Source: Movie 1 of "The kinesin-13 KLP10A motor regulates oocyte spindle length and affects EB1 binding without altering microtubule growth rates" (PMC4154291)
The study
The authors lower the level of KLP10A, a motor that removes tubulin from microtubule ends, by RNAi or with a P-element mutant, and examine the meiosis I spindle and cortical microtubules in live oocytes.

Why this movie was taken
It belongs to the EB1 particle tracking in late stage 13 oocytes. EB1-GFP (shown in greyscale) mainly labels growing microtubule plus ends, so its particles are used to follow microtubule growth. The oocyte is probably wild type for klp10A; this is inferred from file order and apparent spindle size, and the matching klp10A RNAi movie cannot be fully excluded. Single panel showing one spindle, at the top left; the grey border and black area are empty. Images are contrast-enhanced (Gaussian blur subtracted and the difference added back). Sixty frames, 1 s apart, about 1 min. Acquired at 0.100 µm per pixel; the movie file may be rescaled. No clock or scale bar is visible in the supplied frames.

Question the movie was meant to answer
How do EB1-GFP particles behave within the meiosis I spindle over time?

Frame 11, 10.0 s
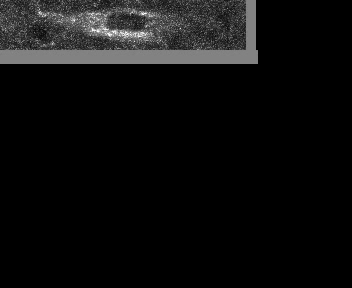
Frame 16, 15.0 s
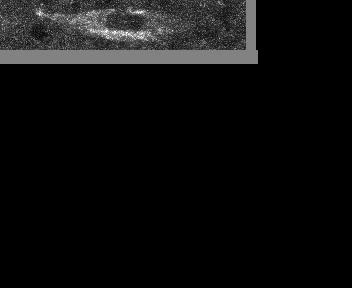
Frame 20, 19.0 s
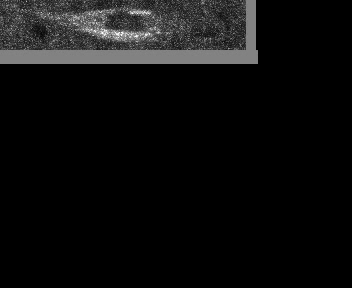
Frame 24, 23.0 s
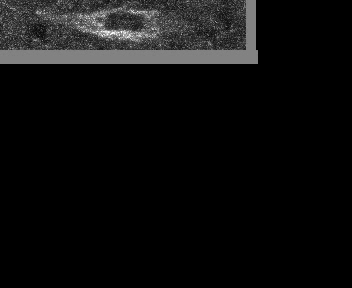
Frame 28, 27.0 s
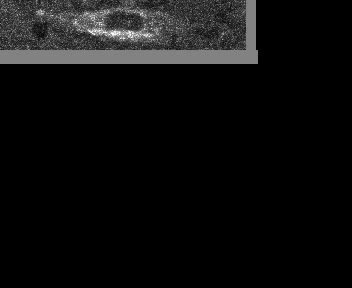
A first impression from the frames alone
A group of growing ends advances along one flank as a wave. Seen: an EB1-GFP segment much longer than one comet brightens from about 11-13 s. Its outer front advances away from the visible pole for about 3 µm at roughly 0.2 µm/s, while its inner end barely moves and the signal thins. Inference: many plus ends started within a short time at one place, or a local condition let existing ends grow together. A group start could come from augmin-type branching or from synchronized rescue. Bundle sliding is less likely because the inner end stays put.

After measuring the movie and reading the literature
A straight bar of growing microtubule ends extends
Once in one fly egg spindle, a thin straight streak of a protein that marks growing microtubule ends lengthens from beside the chromosomes toward one pole by about 2.4 µm in 13 seconds, at ordinary growth speed, while its inner end stays put; why it forms was not tested.

What could not be tested comes first: there is no tubulin mark, z-stack, nucleator label, comet calibration or second wild-type tracking movie. The claim is therefore about one event in one oocyte.

Beside the karyosome of a wild-type Drosophila oocyte meiosis I spindle, a streak of EB1-GFP lengthens along one flank. This is confirmed. In fixed strips the brightening passes outward in order, from x=135 at frame 11-12 to x=159 at frame 25: 1.8-1.9 px/s, r=0.99, about 0.18-0.19 µm/s. A moving-step scan scores it above every one of 100 scrambled nulls (39 against 19±3), although the strip was chosen after seeing it. The inner end stays at x=125-129. By frames 19-23 the streak is a straight bar that leaves the curved contour.

Several measurements complicate a simple wave. A shorter patch was there before and dimmed first, and a gap darkens beside the bar. Whole-flank signal hardly changes. Fading has no trailing front. Looser fits were irregular or failed, and a correlation measure did not show that the bar is longer than usual comets.

The front moves at the authors' speed for single plus ends, 0.184 and 0.190 µm/s. Growth of several ends in one bundle, started over several seconds near the chromosomes, remains the best reading, at about 0.55. A synchronous start is not shown, and nucleation, branching and rescue are all untested. If nucleation is involved, the equatorial Subito/γ-tubulin pathway fits at least as well as augmin. A bundle tilting into focus is the main rival (about 0.2): it explains the gap, the straightness and the flat total, but not the steady growth-like speed; karyosome area and the middle bar width give no sign of it, while the inner part does narrow. One EB1-decorated elongating bundle is next.

No clear repeat was found in 0 of 3 other movies. One Movie 3 strip is borderline (z 3.0), among 20 strips scanned. Strong synthetic fronts were recovered in 80-100% of trials, half-strength ones in 24-84%, so rarity is not established.

The paper partly contains this. Fig. 4A appears by eye to show frames 12-16, with a poleward track on this very spot. It stops before the bar lengthens, and the passages read do not describe a group. What is left as new is the single extended bar. It is a real event of ordinary growth speed and moderate interest.

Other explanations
1. A bundle tilting or rotating into the focal plane (about 0.2). For: single-plane imaging; slow spindle turn; gap opening on the same flank; bar off the old contour; nearly constant whole-flank signal; inner part narrows from sigma 2.16 to about 1.64 px as it brightens (frames 10-13) and outer width is variable (1.96-3.76 px). Against: tilt does not predict a steady speed equal to growth; middle width is steady (1.54-1.62 px, frames 10-24); karyosome dark area shows no jump in frames 10-25 (397-432 px).
2. One or few microtubules with EB1-GFP along newly grown lattice, an elongating decorated bundle (about 0.15). For: near-even brightness in frames 16-22, straightness, fixed inner end. Against: no other such long streak was found in this movie. EB1 can form extended lattice structures with Ska1 in another system.
3. Bundle sliding (about 0.07). For: a sliding overlap could lengthen with one end fixed; no tubulin mark. Against: speed match to growth; fixed inner end.
4. Noise or chance alignment of unrelated comets (about 0.03). Against: no null of 100 reached the score and the bar is visible in two-frame means.

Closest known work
NEAREST, opened: PMC4154291, the source paper (figure). Same: same oocyte, same speed, the first seconds of this structure drawn as a poleward track. LEFT AS NEW: only that this track becomes a straight 2-2.5 µm bar with a fixed inner end and an ordered front, once. Its cited predecessor, Liang et al. 2009, was not found by search, so overlap there is unchecked.
PMC6168254 (passages opened): Subito recruits γ-tubulin complex to the Drosophila oocyte spindle equator to nucleate microtubules. Plausible source; no EB1 front in the passages returned.
PMC3681601 (abstract; opened by keyword with no match): augmin is needed near the poles of this oocyte spindle.
PMC10284841 (passages opened): branching near chromosomes in Xenopus extract, plus-end distributions measured with EB1. Differs: extract, not an intact oocyte.
PMC10752587 (passages opened): k-fibre microtubules grow in unison; mechanical coupling in vitro. Differs: loaded kinetochore tips.
PMC4894954 (passages opened): EB1-Ska1 extended lattice structures; relevant to rival 2 only.

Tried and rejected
Fixed-threshold outer edges gave about 0.1 µm/s; pre-existing flank signal confounds them. The unguided peak-time fit gave -1.36 px/s by picking older signal at x=150-158. The ridge scan also returned a leftward step front (x=140 to 112, frame 12 on, score 19.3), below the null 95% level of 21.8. A first injection control was invalid because the pasted patch had an abrupt time edge and returned wrong speeds or no detection; it was replaced by a synthetic front. A spatial-correlation test of bar length was uninformative. A first karyosome and dark-spot tracker merged with neighbouring dark areas and was replaced by a profile threshold, which itself slipped in frames 21-24. Repeated frames, display jumps and drift were rejected as causes.

